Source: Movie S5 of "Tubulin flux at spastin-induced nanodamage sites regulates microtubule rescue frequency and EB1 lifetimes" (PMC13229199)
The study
The authors use purified proteins and TIRF microscopy to study what happens when spastin, an ATP-driven enzyme, removes tubulin from microtubules while free tubulin is present. They ask how the nucleotide on the free tubulin (GTP or GDP) matters and what the end-binding protein EB1 recognises on the lattice.

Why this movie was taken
It is the GDP-tubulin condition, paired with a GTP-tubulin movie (Movie S6). There are no cells. GDP-microtubule extensions were grown from GMPCPP seeds and capped with GMPCPP-tubulin, which suppresses end dynamics. In the experiment, 12 µM GDP-tubulin with EB1-GFP is perfused first, then 5 nM spastin with the same mix. Left panel: GDP microtubule extension (grey). Middle: EB1-GFP (grey). Right: merge, microtubules magenta and EB1-GFP cyan. Scale bar 10 µm. A clock in seconds reads 31.0 s in the last frame; none is visible in the first. The frame interval and moment of spastin arrival are not stated.

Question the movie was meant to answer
Does EB1-GFP signal along the microtubules change when spastin acts in the presence of GDP-tubulin, and if so, where and when?

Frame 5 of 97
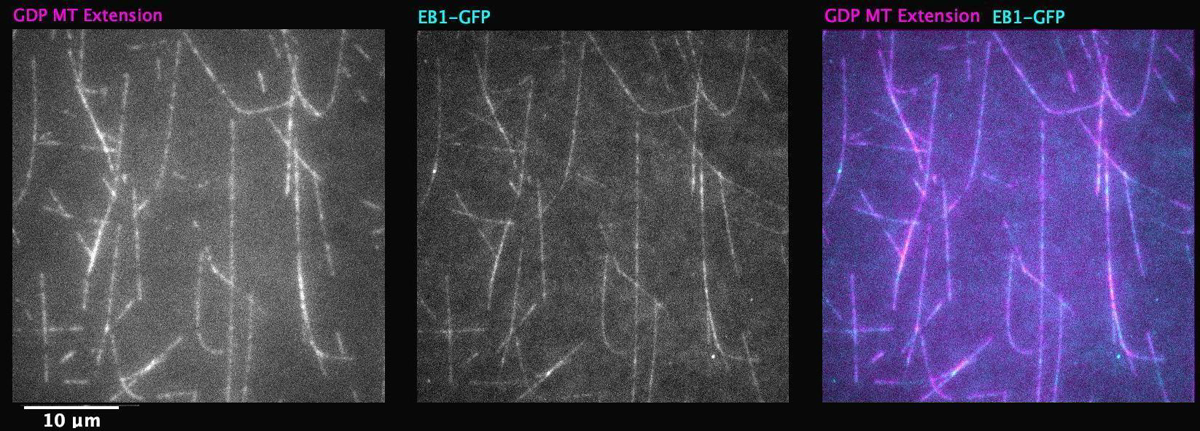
Spastin is a hexameric AAA ATPase that, in other work, grips tubulin's C-terminal tails and uses ATP to pull dimers out of the microtubule wall. Each gap it leaves can either widen until the filament breaks or be refilled from the free tubulin pool. The microtubules here are GDP lattices grown from GMPCPP seeds and closed with GMPCPP caps, so a change along the shaft should come mainly from the lattice rather than from growing or shrinking ends. EB1 binds in the groove between protofilaments and is known to prefer the GTP-like lattice of growing ends, with weaker affinity for GDP lattice. Supplying only GDP-tubulin therefore asks whether spastin-made damage alone recruits EB1, or whether GTP-tubulin has to be inserted.

The opening title reads "Before Spastin Perfusion", so this is the baseline, and the microtubules look intact: long shafts run without obvious breaks. EB1-GFP decorates them weakly and fairly evenly along their length, with no comet-like enrichment at the ends. Capping alone does not explain that, because capped filaments in the paired GTP-tubulin movie carry bright EB1 spots at many ends before spastin; the lack of GTP-tubulin to add there probably does. EB1 is stronger where microtubules cross or run together, probably because more lattice lies there, and a few isolated bright spots may be aggregates. Some short segments carry tubulin signal but little EB1.

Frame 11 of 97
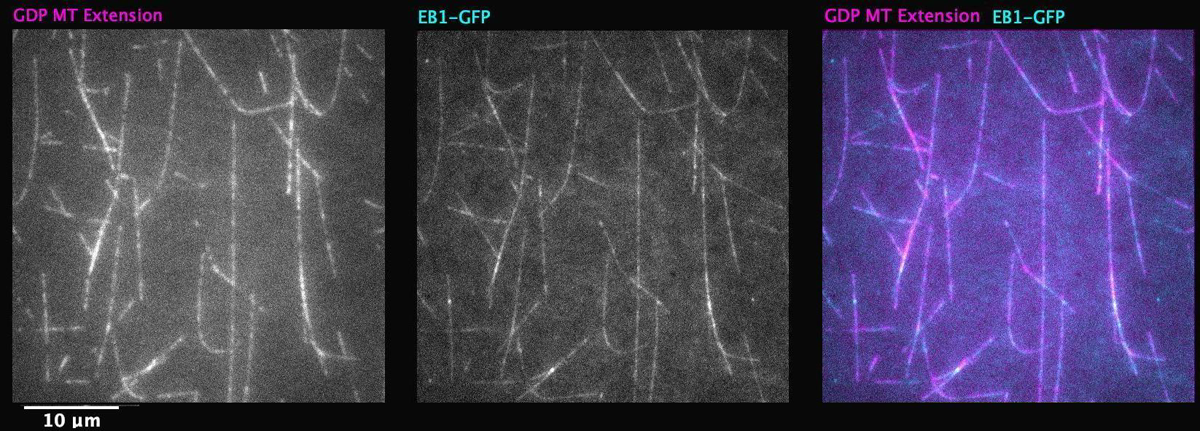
The microtubules are holding steady before spastin: no shaft breaks, shortens or develops a lasting gap, and the capped ends neither grow nor shrink. EB1-GFP remains a weak coat along the GDP lattice, with the same average signal per tubulin from first to last image of this stretch. Its brighter patches shift from one moment to the next, including along the long filament with the strongest EB1 signal, but none persists and grows as a local site of recruitment would. This flicker fits EB1's rapid exchange, since in other work single EB1 molecules stay on the lattice for about a second or less, and image noise adds to it.

The bright EB1 spots on the filaments come and go, so they were probably small clusters binding briefly. A few fainter spots away from the shafts stay exactly in place throughout, as clusters stuck to the glass would. This stretch sets the range of normal fluctuation that any later EB1 response must exceed, although it holds only six distinct images and so samples a short time.

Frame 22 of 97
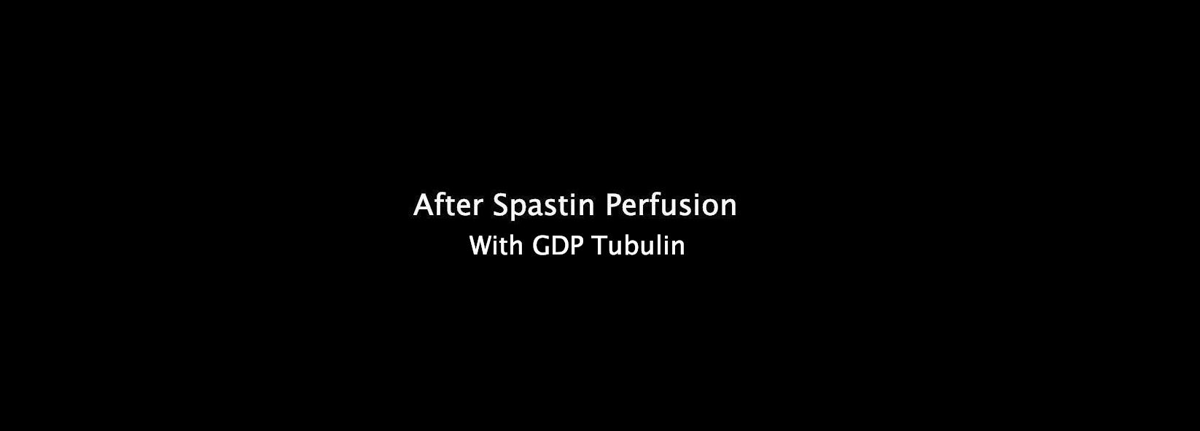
Spastin now enters the system: a title card reading "After Spastin Perfusion, With GDP Tubulin" replaces the microtubules, so no filament or EB1 behaviour can be read at this moment. Before the card the last pre-spastin image is simply held still, so it adds no further evidence of stability. The weak, flickering EB1 coat of the baseline therefore reflects binding to GDP lattice that spastin has not touched. The time lost between the two phases is not given, so the first microtubules shown next may already carry damage.

From here, spastin can pull dimers from the shafts while the free pool offers only GDP-tubulin. If EB1 needs newly inserted GTP-tubulin, its coat should stay weak even as shafts thin or break. If it recognises the damage itself, lasting EB1 patches should appear along the shafts. Any break would also expose uncapped GDP ends, which are expected to shrink without GTP-tubulin to rescue them.

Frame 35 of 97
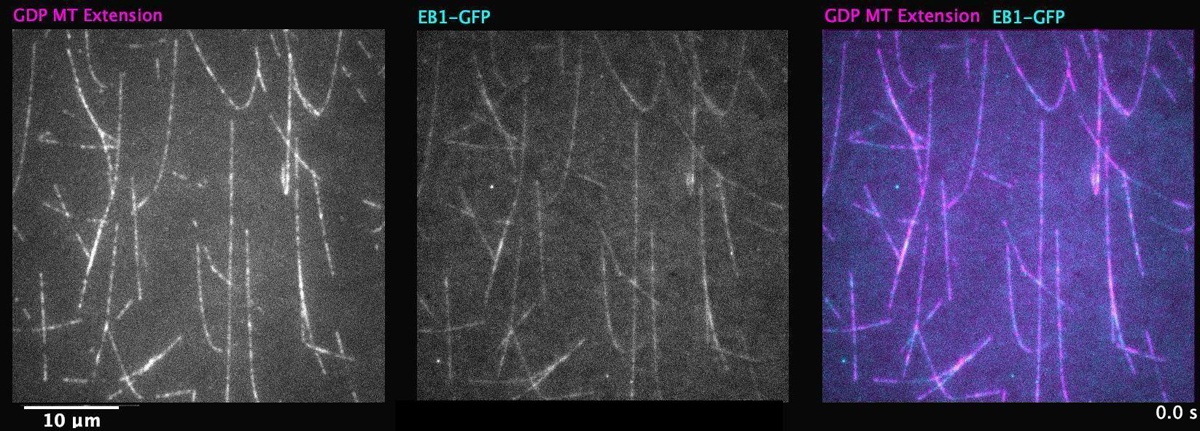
The microtubules enter the spastin phase still as long, largely continuous shafts, so any tubulin spastin has already removed is too little to cut them visibly. The movie's clock reads 0.0 s here, but that need not be the instant the enzyme arrived. In other work spastin assembles into hexamers on the lattice and must extract many dimers before a filament gives way, so a lag before breakage is expected. The filaments are only partly held to the glass: one beside the central microtubule now reaches about 7 µm farther up its neighbour than before, and the arc near the upright right-hand filament has swung its free arm away from it. Later movement or disappearance alone is therefore not proof of cutting. The beaded tubulin signal along the shafts probably reflects uneven incorporation of labelled tubulin, so dim stretches alone are not proof of gaps.

EB1-GFP still coats the GDP lattice weakly along its length. It is stronger where filaments overlap or run side by side, and its few isolated spots lie mostly off the shafts, probably as clusters on the glass. No clear damage-linked EB1 patch stands out on a single filament. This is the starting point for judging whether spastin alone recruits EB1.

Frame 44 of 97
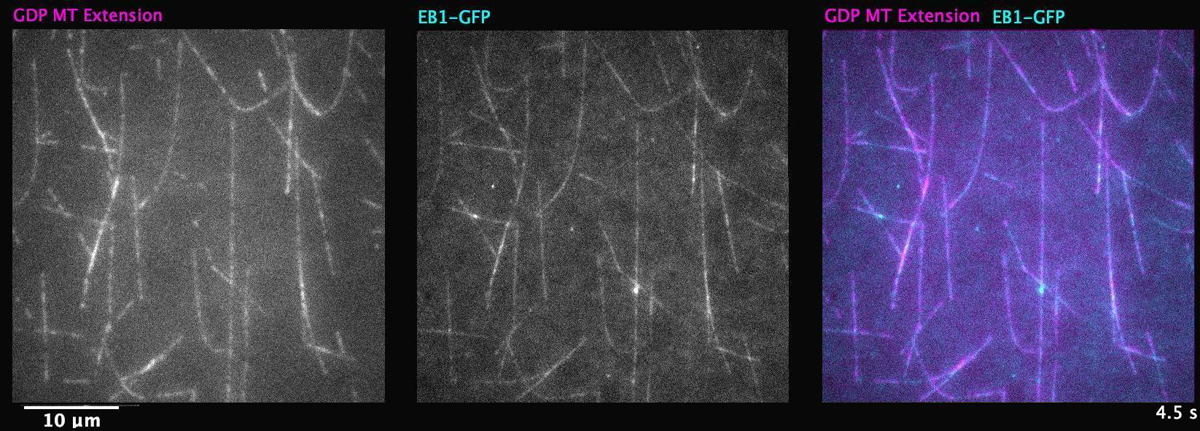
Spastin appears to make its first cut of the movie here, on the filament beside the long central microtubule. That filament bends sharply at a dim stretch at 3.0 s, and by 3.5 s a gap of about 1.3 µm separates two pieces, in both the tubulin and the EB1-GFP signal. The gap remains in the following frames while the two pieces slide together along the central shaft and lie at different angles. A focus change would not produce this, although the dim stretch, present at 0.0 s, may have been weak lattice before spastin reached it. Elsewhere the shafts stay continuous, so any dimer removal there is still below what the tubulin signal can show. The general loss of sharpness after 3.0 s affects all filaments at once and probably reflects focus. Loose microtubules also sweep through, each seen for a single frame, at 2.0 and 2.5 s; whether they were cut or merely detached cannot be told.

EB1-GFP still forms a weak coat and builds no lasting patch at the cut. A bright spot on the long right-hand filament at 2.5 to 3.0 s is gone by 3.5 s, and another appears abruptly at 4.5 s where the central microtubule is crossed by an oblique one. Such sudden brightness suggests landing clusters more than gradual recruitment to damage; the newer spot must persist or spread to count as a response.

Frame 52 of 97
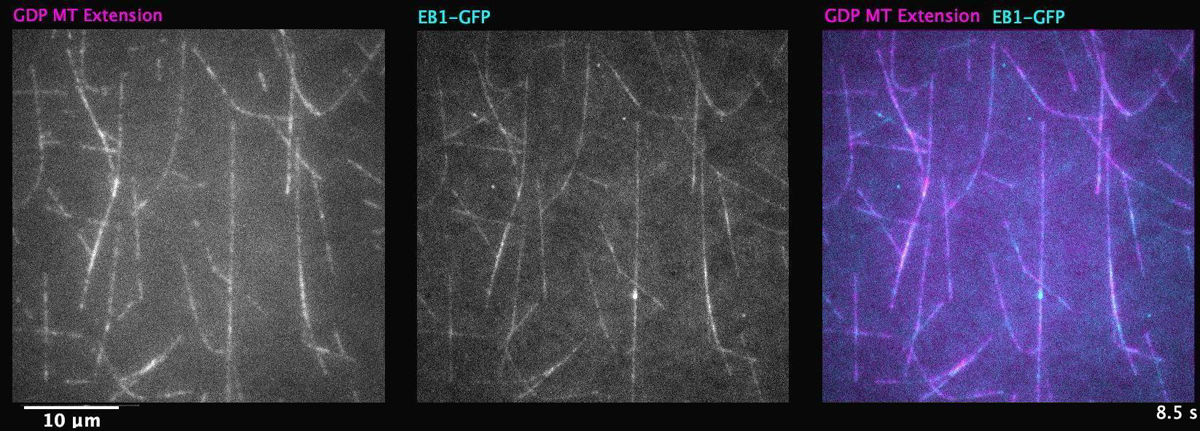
The filament cut beside the central microtubule now comes apart while the other long shafts stay continuous to 8.5 s. Its upper piece swings until 6.5 s, when its lower, cut end leans onto the central shaft, and it is no longer distinguishable from 7.0 s; its lower stump stays in place. From 8.0 to 8.5 s the tubulin signal of the central shaft below the oblique crossing nearly doubles while the shaft above it is unchanged, so a second strand has come to lie along it, probably the cut piece. EB1-GFP rises there by a similar factor, as expected for twice the lattice rather than recruitment to damage. A small EB1 spot appears on the upper piece roughly 3 µm from its cut end at 5.5 to 6.0 s and fades by 7.0 s, too brief to count as a lasting response.

The EB1-GFP spot near the oblique crossing persists for these 4 s but stays compact, shifting only about 0.5 µm along the central shaft. That argues against a passing particle, yet fits a cluster held on the filament better than EB1 spreading over damage. The strong EB1 stretch low on the long right-hand microtubule coincides with two strands, which separate at 6.5 s, so extra lattice explains at least part of it.

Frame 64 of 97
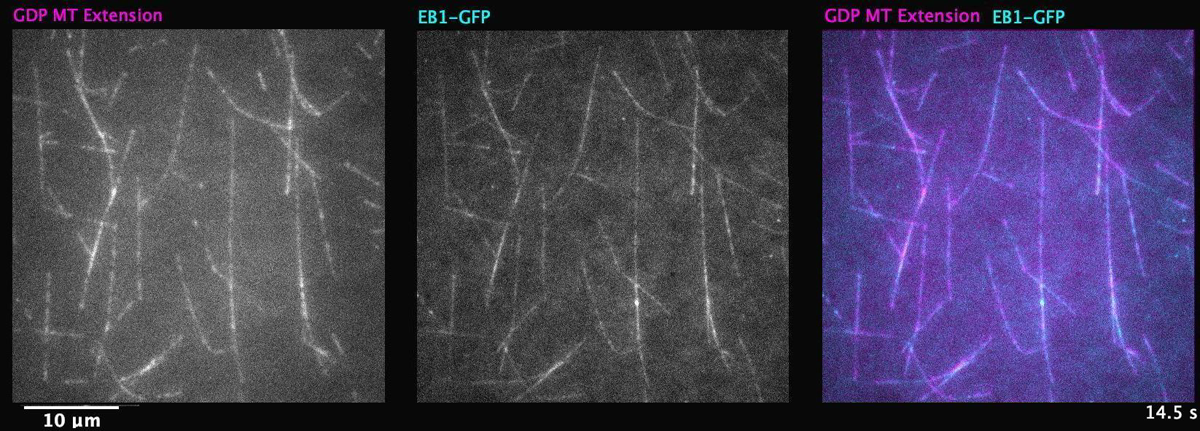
Spastin now breaks a second filament. The upright microtubule on the left is continuous at 12.5 s but has a gap about 7 µm above its bright crossing with a neighbour at 13.0 s. By 14.5 s the two pieces lean in different directions, and the lower one has also come away from the crossing, so they are no longer mechanically joined, which focus loss alone would not explain. The gap is already about 2.5 µm wide when first seen and widens little afterwards. That is too abrupt for shrinkage of the exposed GDP ends alone; recoil of the pieces, or loss of a short segment between two cuts, probably opened it. The far-left filament changes its bend and the curved one at upper right loses part of an arm; these may be further breaks, but need confirming.

EB1-GFP forms no lasting patch at the cut site beforehand and does not clearly mark the new ends. The brightest sustained EB1 stretch lies on the central shaft below the oblique crossing, where tubulin is also about twice that of the shaft above, so the doubled strand accounts for it. The compact spot slides about 1.6 µm down this shaft by 12.0 s and then partly back without spreading, which favours a mobile cluster. Damage severe enough to break a filament still occurs without detectable local EB1 enrichment.

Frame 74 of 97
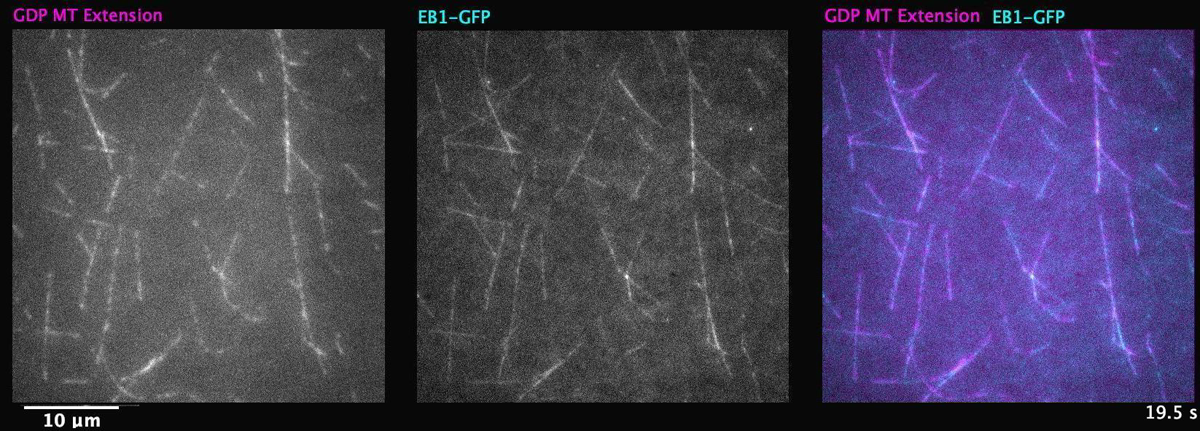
Spastin damage now becomes widespread failure. The central microtubule is still continuous at 17.0 s, but by 18.0 s it has parted in mid-shaft and its lower piece swings about its crossing with the oblique filament. The upper piece also kinks sharply and separates at the kink by 19.5 s, so the lattice there was probably already weakened. The long arc reaching the upright right-hand filament splits by 18.0 s. The long right-hand filament below it, which until now overlapped that upright one side by side, has lost its overlapping upper stretch, leaving about 2 µm between the two. Breaks clustering after scattered early ones fit damage accumulating to a threshold. The central gap widens from about 2 to 4 µm in 1.5 s, probably through both fragment movement and loss of uncapped GDP ends.

The central break opens roughly 5 µm from the bright EB1-GFP spot, and neither the break nor the kink gains a lasting EB1 patch. The spot slides back up to the crossing and then stays there as the shaft pivots; a mobile cluster held at the overlap is likeliest. A second bright EB1 spot sits on the curved filament at 17.5 to 18.0 s, as that filament changes shape, but is gone by 18.5 s. With only GDP-tubulin available, severing still proceeds without evident EB1 recruitment.

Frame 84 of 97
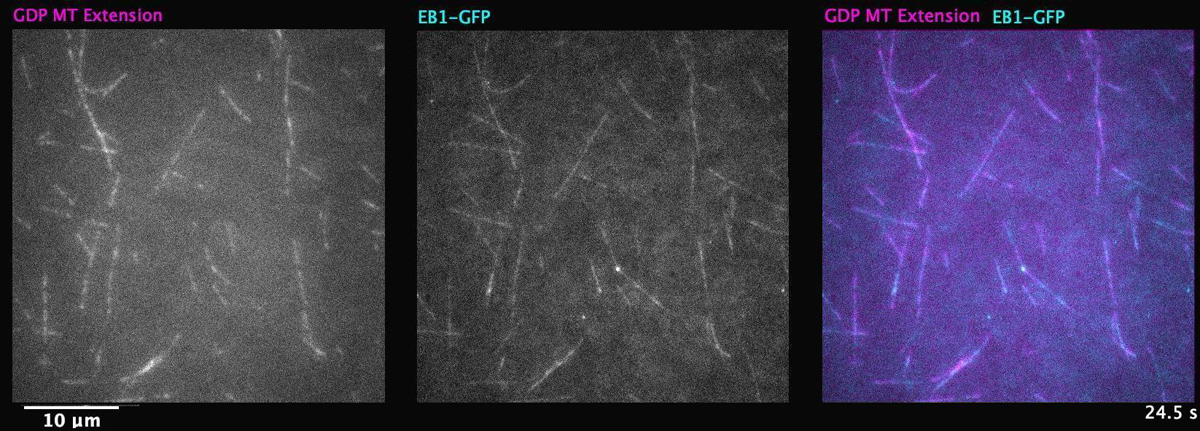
Spastin damage has passed from first breaks to fragmentation, with lattice loss now outpacing any repair. The lower piece of the central microtubule parts near its crossing by 22.0 s, leaving two short remnants by 24.5 s. The gap between the two long right-hand filaments widens from about 2 to nearly 5 µm, all by retreat of the lower one. Its end holds still until 21.0 s, jumps back about 1.8 µm by 21.5 s and then pauses again, so a further cut or loss of a piece explains this better than steady depolymerisation. The upper filament's facing end has sat at this place since before spastin, so it is an original end rather than a fresh cut, and a GMPCPP cap or seed there probably explains its stability. A short filament on the left loses over half its roughly 7 µm between 22.0 and 22.5 s, probably too abruptly for end shrinkage alone, so a severed piece may have drifted away.

EB1-GFP shows no sustained enrichment at these ends. Its average signal per remaining tubulin is the same as before spastin, although the lattice it coats is shrinking. Beads on the slanted filament at 23.5 s vanish by 24.5 s. The compact bright spot remains on the oblique filament after the central one breaks away, so the overlap is not needed to hold it.

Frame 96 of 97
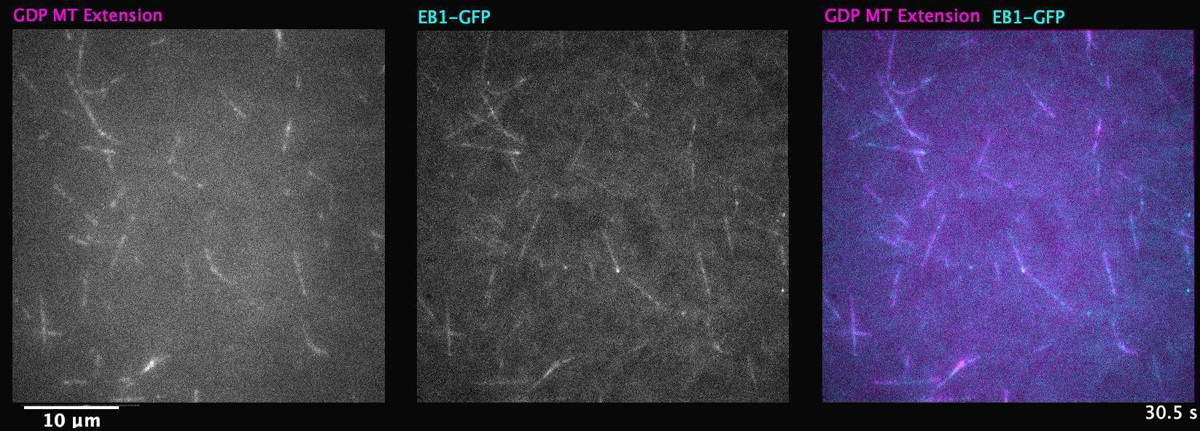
Spastin keeps dismantling the GDP lattice, leaving mostly short remnants by 30.5 s. The upper of the two long right-hand filaments bends at 25.5 s and shows a gap near that bend by 26.5 s. The lower one is parted from its hooked end by 26.0 s. The slanted fragment is still about 10 µm long at 28.5 s but only about 4 µm by 29.5 s. In other work, bare GDP ends shrink far more slowly than this, so further cuts and drifting pieces probably dominate. Some faint stretches may still reflect focus.

EB1-GFP gains no lasting patch at these breaks. It brightens near the bend and at both ends of the slanted fragment at 25.5 s, but fades within about a second while the lattice goes on failing. The terminal stretch of the upper right-hand filament loses nearly all its tubulin label by 28.5 s yet keeps a weak EB1 coat, probably because it is GMPCPP lattice carrying little extension label rather than repaired shaft; in other work EB1 binds GMPCPP lattice more strongly than the extensions grown from it (PMC2761489). The one compact spot persists on the oblique filament without spreading. With GDP-tubulin, then, damage alone does not visibly sustain EB1 recruitment.

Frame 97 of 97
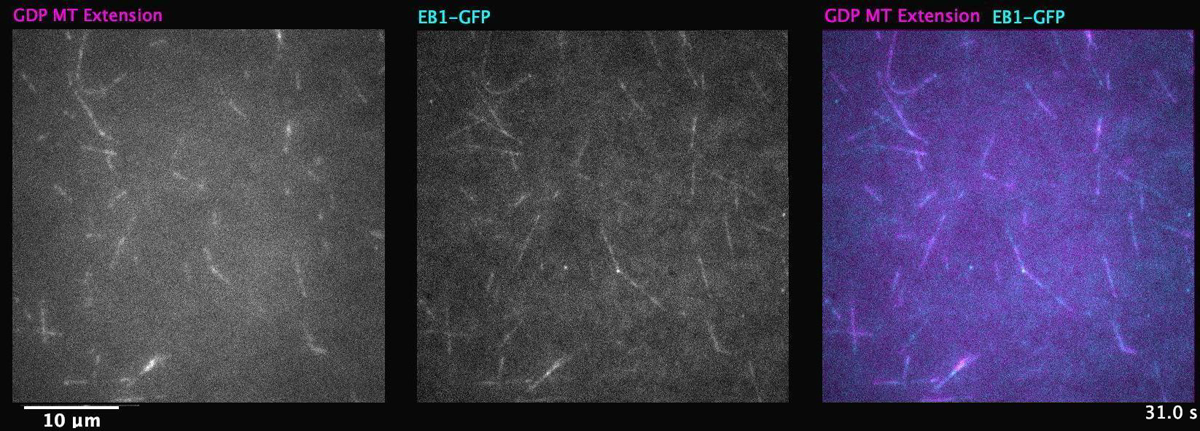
Spastin leaves a fragmented GDP lattice as the movie ends, and this last half second adds at most small further losses. A filament about 4 µm long on the lower left keeps its upper half while its lower half sits to one side, as if newly cut. The oblique filament also shows a gap in its lower arm. With no later frame, neither can be told from flicker or fragments swinging through the TIRF layer, as a faint strand appearing nearby probably does.

EB1-GFP still coats the remnants, so its lack of lasting patches is not due to EB1 being lost or unable to bind. It looks somewhat crisper along several filaments at once, which suggests focus rather than local recruitment. The compact spot stays at the bend of the oblique filament without spreading. Overall, microtubules that held steady before spastin break up within about 30 s of movie time, and free GDP-tubulin neither visibly preserves them nor gives EB1 a sustained binding site at damage.

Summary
Spastin uses ATP to pull tubulin dimers from the microtubule wall, and a shaft survives only if refilling keeps pace with this loss. Before spastin, the capped GDP microtubules stay intact and EB1-GFP coats them weakly and evenly, though this baseline is only six distinct images. The spastin phase opens at 0.0 s on its own clock; enzyme arrival is not marked.

The first apparent cut comes early: the filament beside the central microtubule kinks at 3.0 s and is parted by 3.5 s. The other long shafts followed here stay continuous to 8.5 s. A second filament breaks by 13.0 s, and several more part by 18 s. By 24.5 s the central microtubule is reduced to scattered pieces, and by 31.0 s mostly short remnants remain. Detectable lattice falls by about two thirds between 4.0 and 31.0 s, against roughly a seventh in the paired GTP-tubulin movie, though bleaching and label contrast affect both figures. Lattice loss therefore outpaces repair despite the free GDP-tubulin. Much of the loss is abrupt, which points to further cuts and drifting pieces, with shrinkage of exposed GDP ends probably adding to it.

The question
EB1-GFP shows no sustained rise along the microtubules when spastin acts with GDP-tubulin. Its signal per remaining tubulin is about 0.59 before spastin and 0.57 at the end, in display units, and bright EB1 puncta become fewer as lattice is lost. The same measure rises from about 0.8 to 1.8 in the GTP-tubulin movie, with about twice as many puncta, so it detects a response when one occurs. At the breaks followed around frames 42–48, 62–64, 71–74 and 84–96, any brightening lasts only about a second. The one lasting bright stretch, on the central shaft from 8.5 s, has twice the tubulin as well, because a second strand lies there. The remaining exception is one compact spot, which moves but does not spread.

The movie answers clearly against strong, lasting recruitment, but not against weak or brief binding, because frames are 0.5 s apart and focus varies. In other work EB1 binds opened, disrupted lattice more readily (PMC6742484), so short-lived binding at damage remains possible. Together the two movies support a need for GTP-tubulin, although they are one field each and do not show where new tubulin enters.

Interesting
First, some EB1-coated stretches carry little extension signal, including the oblique line at upper right in frames 5, 52 and 84, part of which persists in frame 97. The end of the upright right-hand filament likewise keeps EB1 after its tubulin label has gone. They are probably GMPCPP seeds or caps labelled differently, which EB1 is known to bind more strongly than GDP extensions (PMC2761489). I am moderately sure; imaging a separate seed label would test it.

Second, the bright overlapping filaments at lower left outlast most single shafts and are still visible at 31.0 s. Neighbours may shield the lattice from spastin or hold cut pieces in place, or GMPCPP lattice may lie there. Confidence is low; comparing break rates in bundled and single filaments with mapped seeds would test it.

Third, the compact EB1 spot slides about 2 µm down the central shaft and back, then stays on the oblique filament from about 19.5 s. A mobile EB1 cluster is likelier than a repair site, with moderate confidence. Photobleaching would test exchange, and a labelled-spastin or no-spastin control would test dependence on the enzyme.

